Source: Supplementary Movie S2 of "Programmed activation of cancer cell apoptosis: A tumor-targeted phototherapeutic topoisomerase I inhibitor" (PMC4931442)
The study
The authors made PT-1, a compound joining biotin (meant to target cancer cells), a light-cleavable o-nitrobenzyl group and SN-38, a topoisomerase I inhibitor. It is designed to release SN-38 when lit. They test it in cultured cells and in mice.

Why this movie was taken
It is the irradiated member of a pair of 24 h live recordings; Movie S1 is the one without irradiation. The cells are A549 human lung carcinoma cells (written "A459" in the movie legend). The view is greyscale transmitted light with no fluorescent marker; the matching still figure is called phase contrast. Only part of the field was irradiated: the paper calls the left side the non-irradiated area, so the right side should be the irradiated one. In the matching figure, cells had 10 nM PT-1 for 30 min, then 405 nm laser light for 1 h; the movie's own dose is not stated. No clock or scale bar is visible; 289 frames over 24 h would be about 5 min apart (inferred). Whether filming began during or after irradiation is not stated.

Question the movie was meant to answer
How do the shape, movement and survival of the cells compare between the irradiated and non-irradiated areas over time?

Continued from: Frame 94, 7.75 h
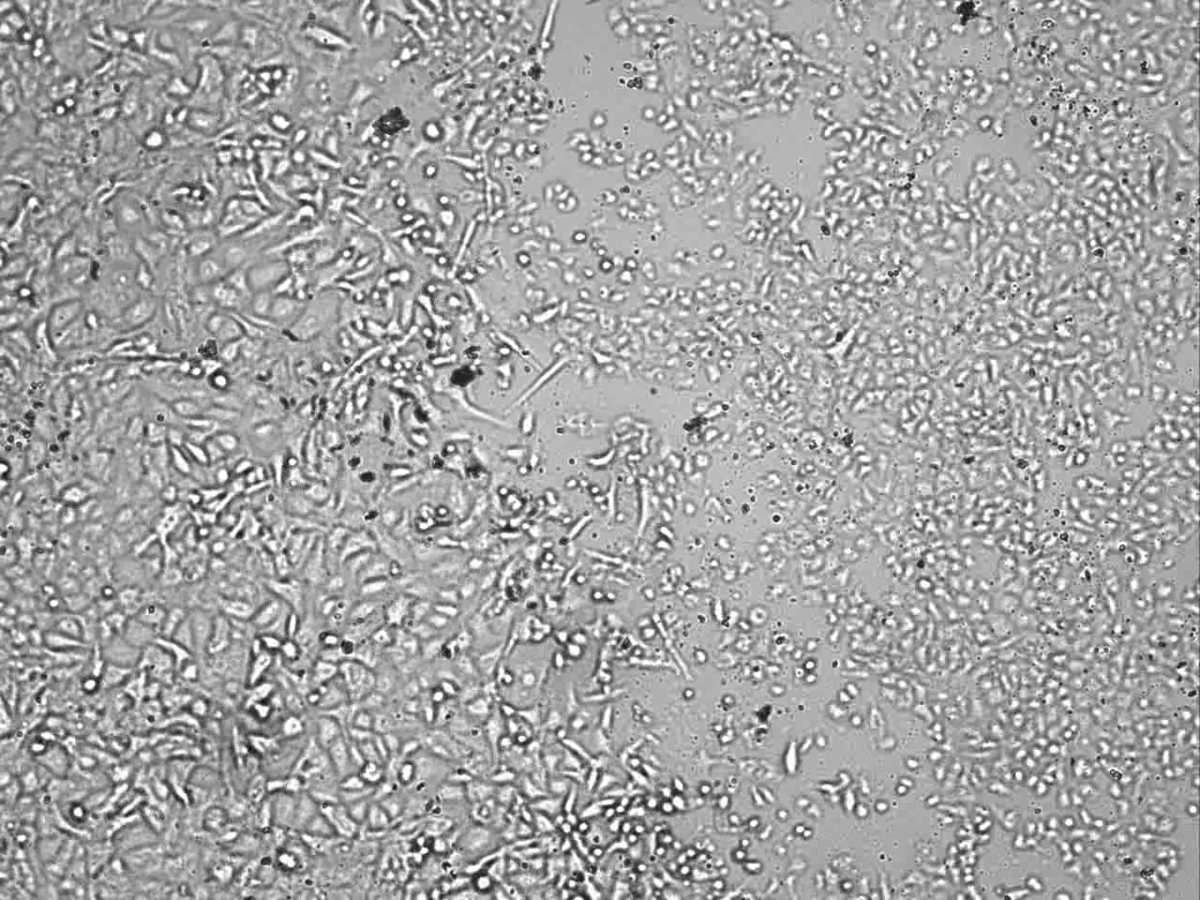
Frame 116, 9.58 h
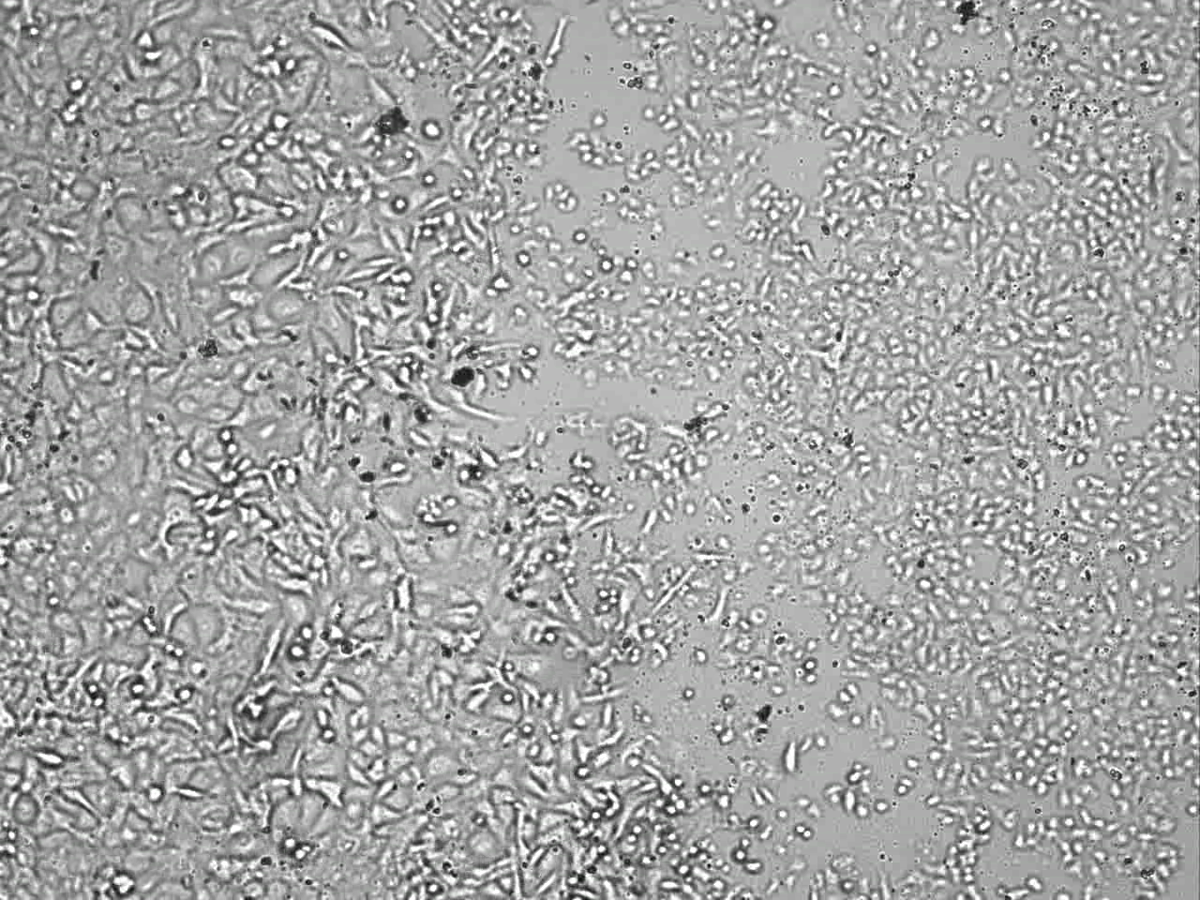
Two more cells divide, one deep in the non-irradiated sheet and one out in the gap. In the gap, a forked cell draws in its arms from 7.92 h, is a bright sphere at 8.25-8.67 h, two bodies at 8.75 h and starts to flatten by 9.42-9.58 h. Deep in the sheet, one cell is a bright sphere at 8.67 h and two small bodies by 9.00 h, of which one lengthens by 9.58 h while the other is still round. Both sequences fit cytokinesis and early respreading. SN-38 spreading through the shared medium has therefore not stopped mitosis at either place, although cells already past S phase could still divide.

Elsewhere in the sheet, a tapered cell lengthens, bends against a neighbour by 9.00-9.25 h and then loses its arms, as protrusion gives way to contraction. The slender cell in the bare gap shortens from 8.08 h and is gone from there by 8.67 h, while the tapered process below the debris persists.

Among the shrunken cells, the angular survivor keeps changing its arms. Pale, flat cells also spread into bare substrate from an upper patch by 8.67 h, so that patch holds living cells too. Most of their neighbours stay fixed, with no wave of detachment or lysis.

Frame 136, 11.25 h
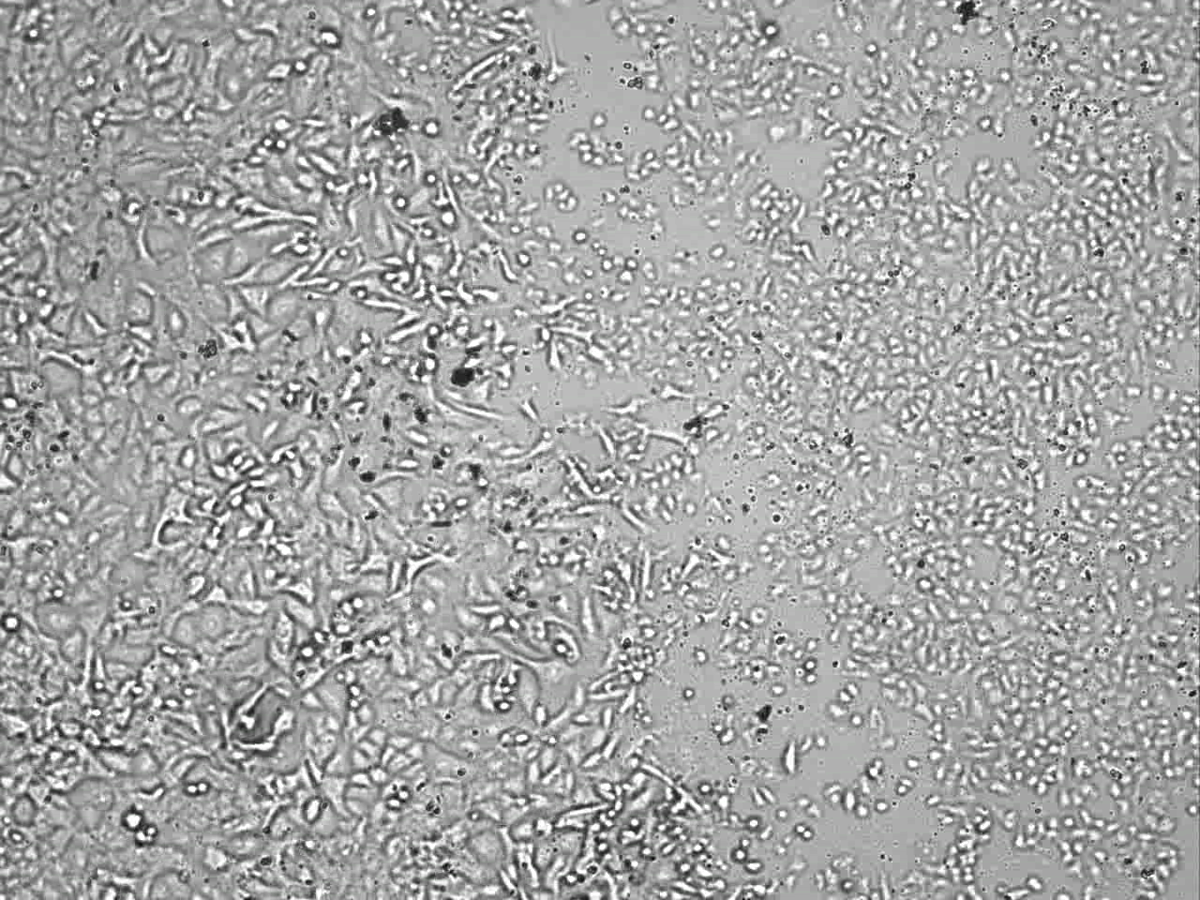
A cell inside the presumed irradiated area divides, so at least one cell there still has a working cell cycle. The angular survivor keeps its arms until 10.00 h, rounds up by 10.17 h, is two bodies by 10.50-10.75 h and flattens again by 11.00-11.25 h without fragments. That order is mitotic rounding, cytokinesis and respreading rather than detachment or blebbing. It may have received less light or drug; nothing here measures either. Most shrunken cells around it still hold their positions.

The non-irradiated cells also keep dividing and push farther into the gap. Low in the sheet, one cell is a bright sphere at 9.83-10.17 h and looks double by 10.42-10.67 h, a neighbour is rounded at 10.67 h and a pair by 11.00 h, and a third, round from 10.00 h, splits at 10.58-10.75 h beside two small bead-like bodies. Its daughters are still round at 11.25 h, so whether they respread is open. Nearby, a rod-like cell thins, then grows forked arms from 10.67 h, probably by new actin-driven protrusion. Several slender cells now lie along the bare channel, where rounded cells sat before; they could be incoming migrants or respreading survivors.

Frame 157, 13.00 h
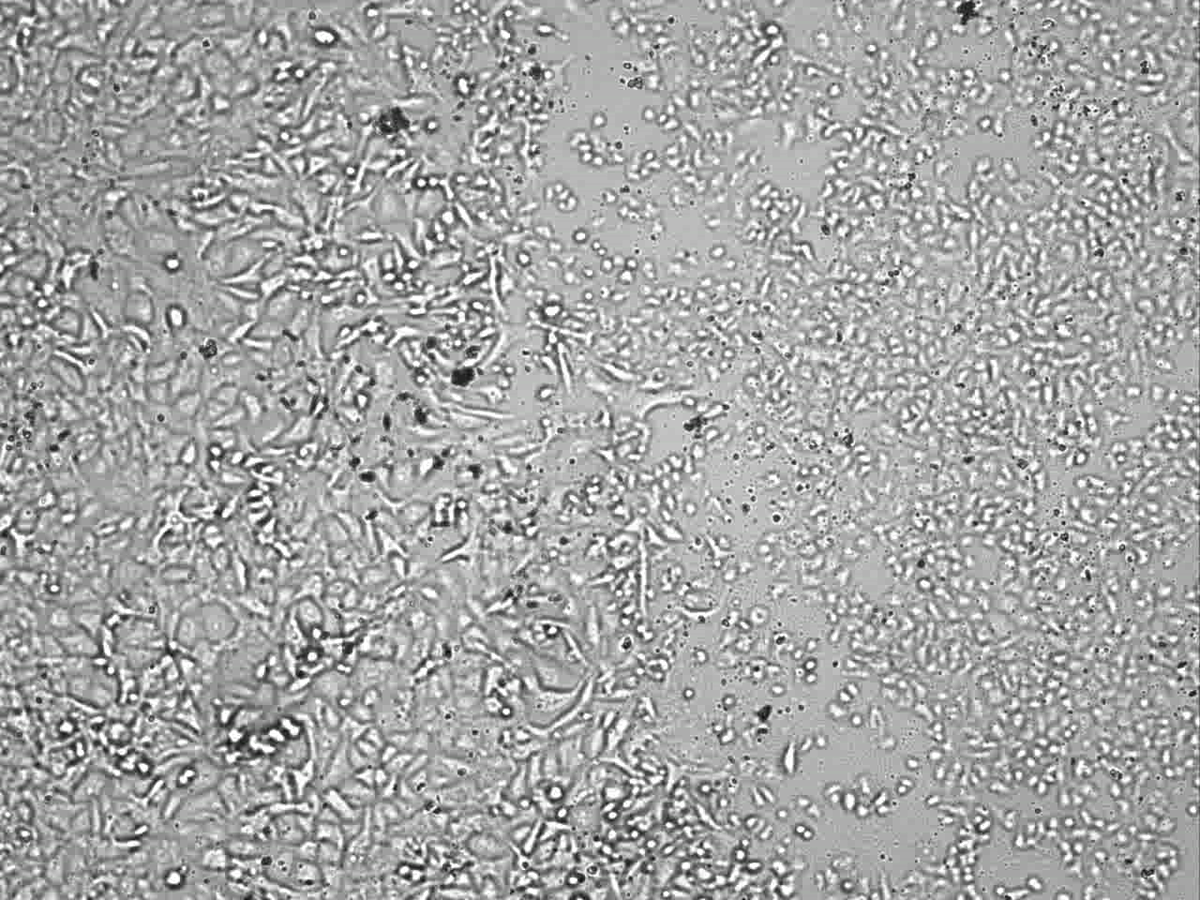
The non-irradiated cells keep cycling between extension and contraction while their front holds and spreads at the gap. Within the sheet, the forked cell loses its arms, stretches into a long, straight spindle by 12.17-12.42 h and is short again by 13.00 h, as expected if new adhesions form under protrusion and then yield to actomyosin tension. The fan of slender cells at the margin persists until about 12.67 h, then partly draws into a bright, compact knot. By contrast, a leading cell broadens into an arch from about 11.83 h and still reaches the debris across the gap at 13.00 h, so its adhesions are probably bearing load. Another long, curved cell extends along the lower sheet edge.

Low in the sheet, cells around a dark hollow become a row of bright, rounded bodies; crowding, mitosis or local death could explain this.

Most shrunken cells in the presumed irradiated area retain their shapes and arrangement. Even at 13 h, the injury shows no general spread into the motile sheet.

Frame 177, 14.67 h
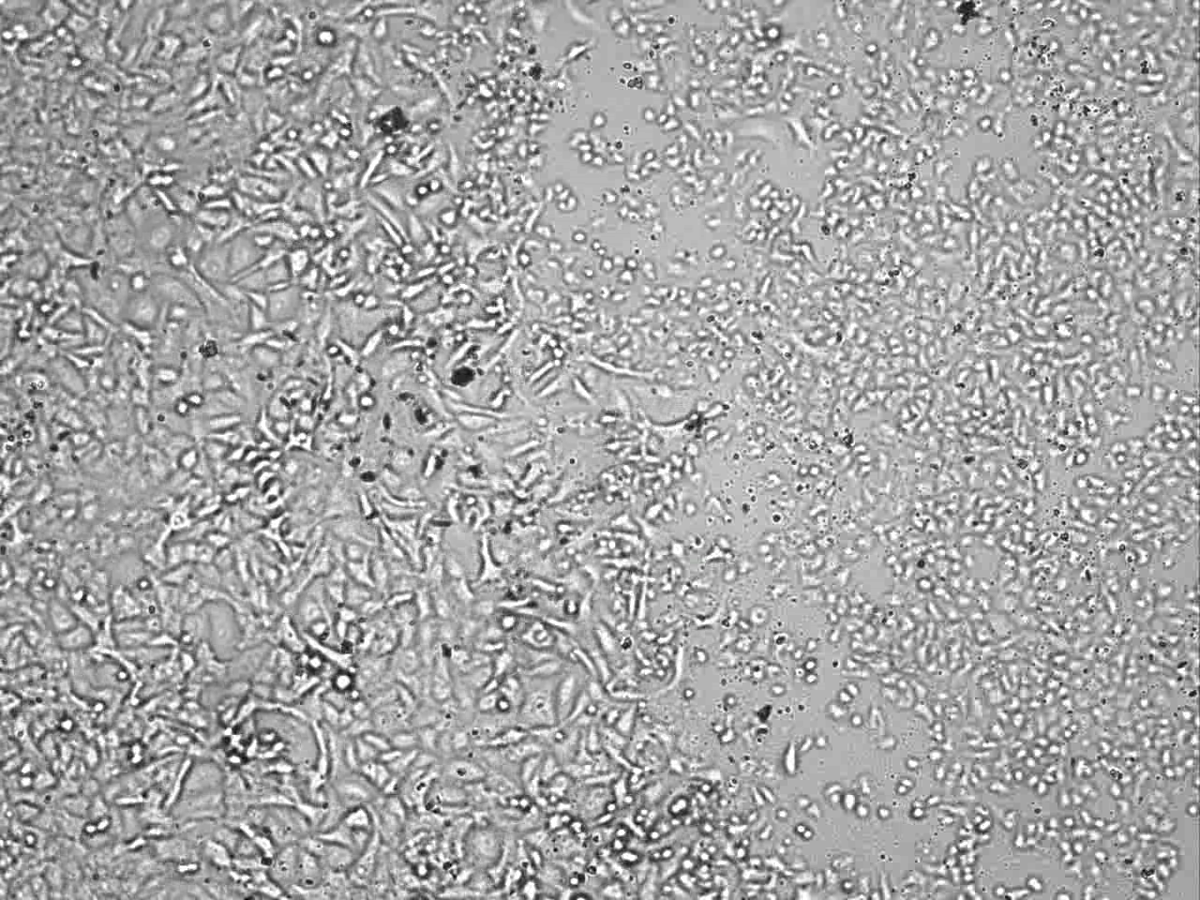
The non-irradiated sheet continues to remodel, and its rounding looks partly reversible. Low in the sheet, the row of rounded bodies breaks up from about 13.58 h and a long, curved cell borders the hollow by 14.67 h, but a compact cluster of bright bodies stays at one end. Temporary contraction, crowding or division would explain the cells that reopen; those that do not could be dead or still crowded. Higher up, a smooth space opens beside a forked cell by 14.08-14.42 h, probably where neighbours pulled apart, although a very flat cell could look the same. Another cell is a bright sphere from about 14.08 h, a candidate for mitosis without visible daughters yet.

At the front, the arched cell keeps its hold on the debris and stretches a broad lamella with a concave edge, as expected when actomyosin tension acts between fixed adhesions.

Among the shrunken cells, a pale, flat cell beside the upper gap enlarges over the interval, while a second pale cell near it narrows into a slender curve by 14.2-14.7 h. Both can therefore remodel their adhesions. Most others remain fixed, so survival there is patchy rather than a general recovery.

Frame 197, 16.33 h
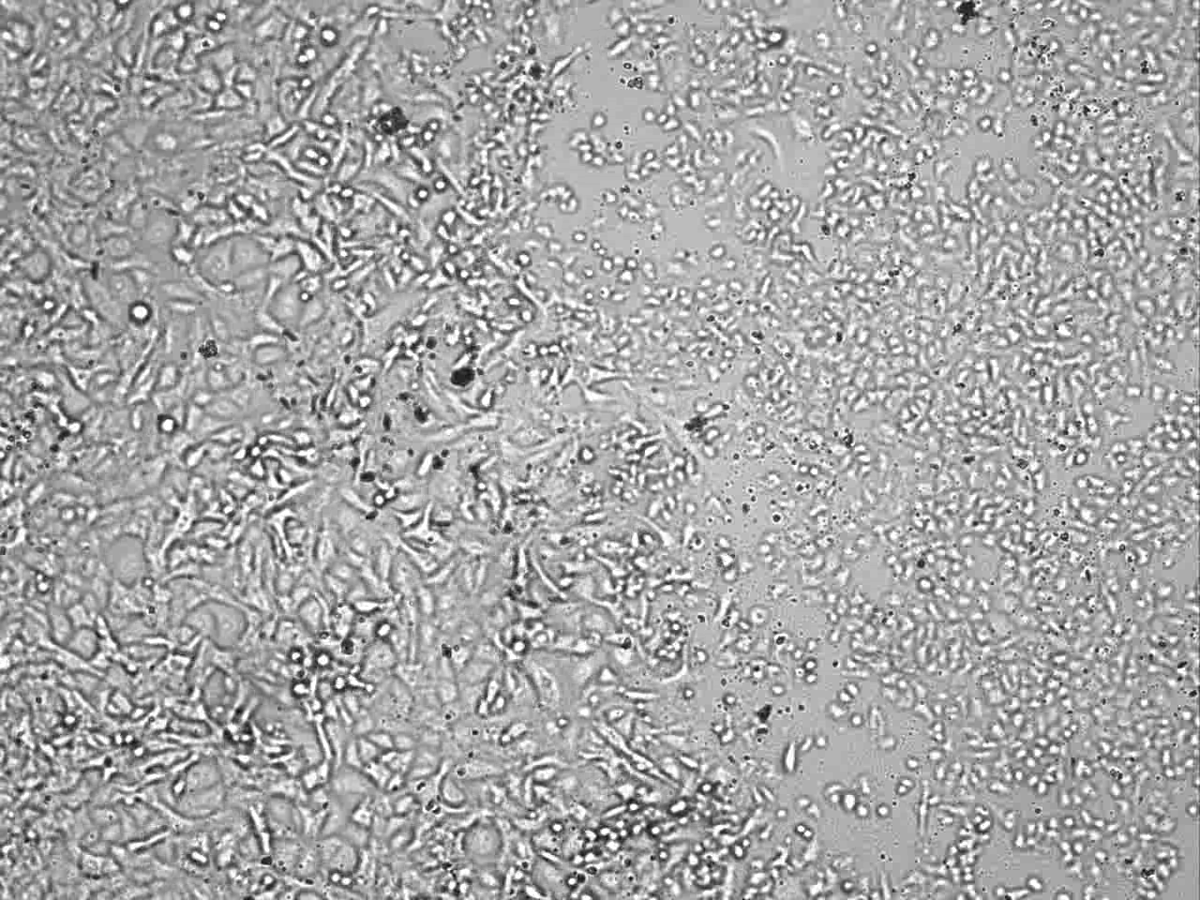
The non-irradiated sheet shifts toward contraction at its front while cells behind keep changing shape. The arched cell beside the debris keeps its concave edge through 15.25 h but has lost it by about 15.75 h, and rounded cells now crowd where the space beneath it had been smooth. Probably its adhesions yielded to actomyosin tension, though crowding by neighbours could also have displaced it. Deeper in, an upright forked cell thins and is gone by about 15.75 h, while a star-shaped cell appears nearby from about then and persists, so new anchored protrusions replace lost ones.

The large sphere that rounded up at 14.08 h stays round until 15.50 h, then breaks into an irregular, lobed shape by 15.67 h. Nearly an hour and a half of rounding without two clean daughters favours a delayed or abnormal mitosis, or blebbing at death. Around it, rods and spheres gather into a cluster of compact, rounded bodies by 15.50-16.33 h. Two isolated spheres seen by 16.08 h are mitotic candidates without visible daughters.

Among the shrunken cells, the pale, flat cell has drawn into a crescent by 15.50 h that is still lengthening at 16.33 h, and the second slender, curved cell near it becomes shorter. Adhesions there can still be remodelled. Most others remain fixed.

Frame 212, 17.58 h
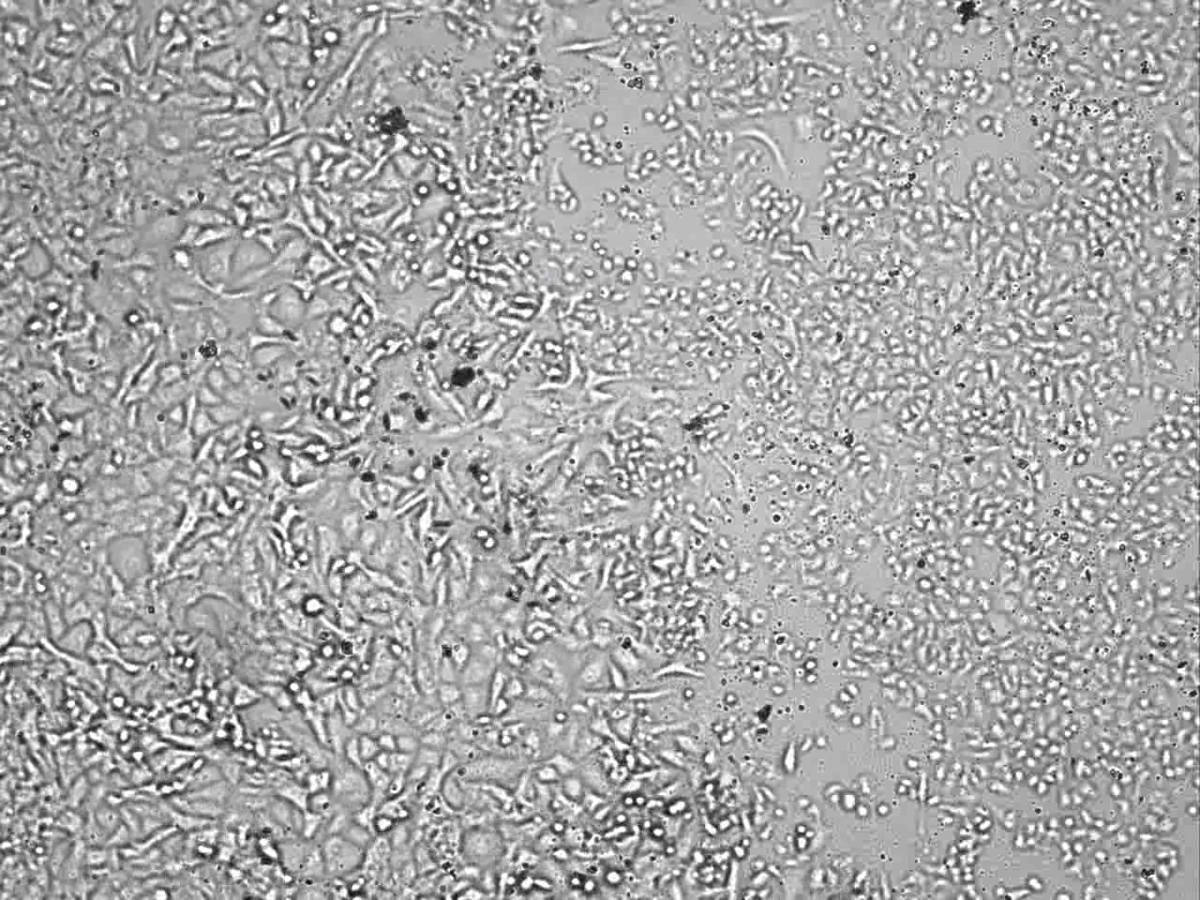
The non-irradiated cells keep dividing, while one cluster of rounded bodies opens only in part. Of the two isolated spheres flagged earlier, one is a pair at 16.50-16.75 h and is no longer distinct by 17.00 h, as expected for cytokinesis and respreading. The other elongates and looks double at 16.58-16.67 h, after which a single small round body stays distinct, so it probably divided too, with one daughter spreading out of sight. The compact cluster low in the sheet thins from about 16.75 h and elongated cells emerge from it, which favours contraction or division for those cells. At least two rounded bodies stay beside the debris through 17.58 h, so arrest, loose attachment or death remains likely for them. A fresh sphere rounds up nearby by 17.17 h and stays round, a new mitotic candidate.

At the front, slender processes stretch toward the debris across the gap and slender cells enter the upper gap, so protrusion resumes after the earlier contraction.

Among the shrunken cells, the crescent lengthens, and where the angular survivor divided a thin, upright cell is drawn out by 17.58 h. In the upper patch, a bright sphere flattens by 17.58 h and a slender cell extends above it from 17.00 h. One compact body at the gap margin becomes tapered. Most others remain fixed.

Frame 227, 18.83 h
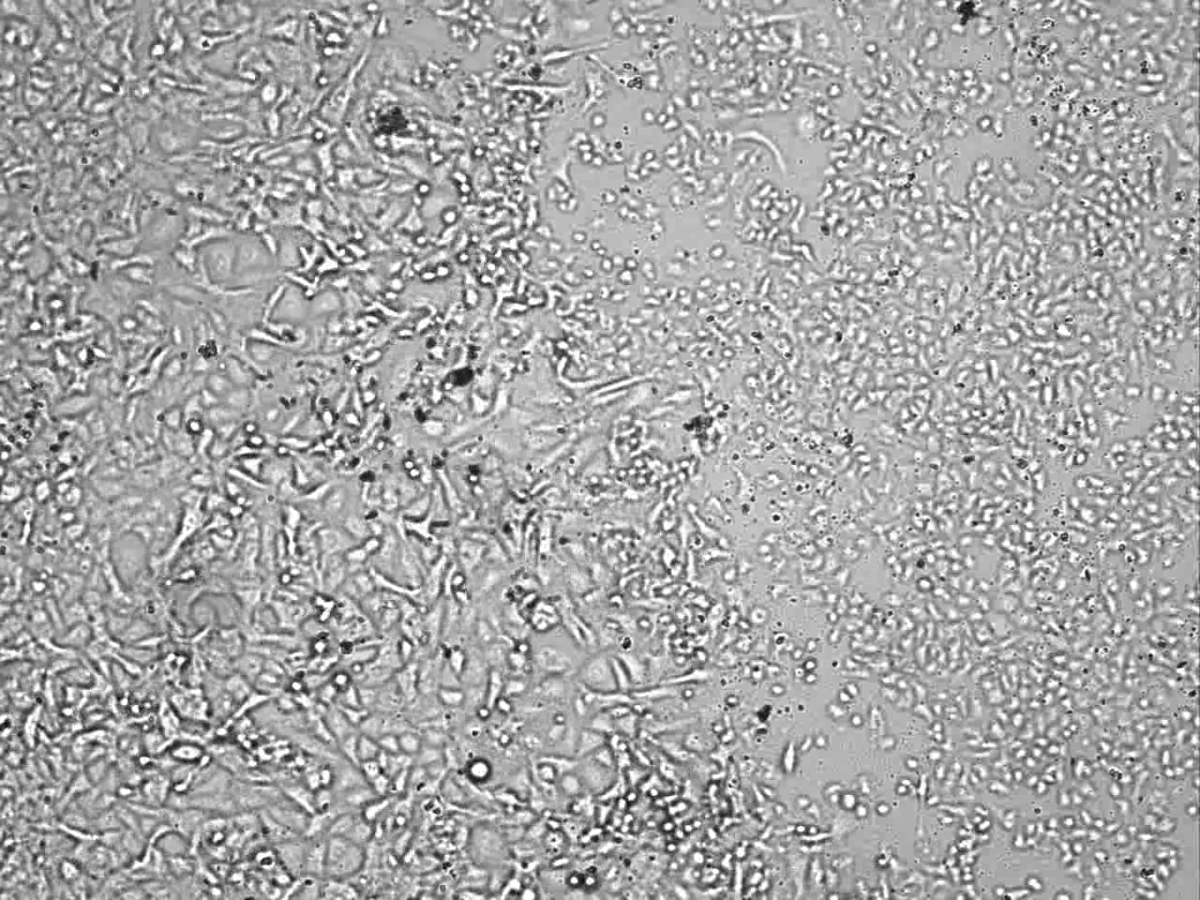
The non-irradiated cells keep dividing, and one long-rounded cell finally changes state. In mid-sheet, a small bright cell is a ringed sphere by 18.17-18.42 h and becomes two touching bodies at 18.67-18.83 h, as expected for cytokinesis. A larger sphere lower down, round since 17.17 h, stays round through 18.67 h, then turns lobed within about ten minutes. That could be cytokinesis with cortical blebbing, but about an hour and a half of rounding also allows mitotic delay ending in apoptotic blebbing, so its fate is open. Beside it, the spheres next to the debris still do not change. Another large cell rounds up between 18.42 and 18.67 h, a new mitotic candidate.

At the front, slender, parallel cells point toward the debris, and a long spindle reaches into the lower gap, so actin-driven protrusion continues.

At the upper gap margin, the tapered cell stays drawn out and grows a second arm by 18.83 h, and a flat cell near it spreads between two slender ones, so living cells hold and extend their footing there. The crescent persists. Most shrunken cells remain fixed, leaving the motility contrast intact near 19 h.

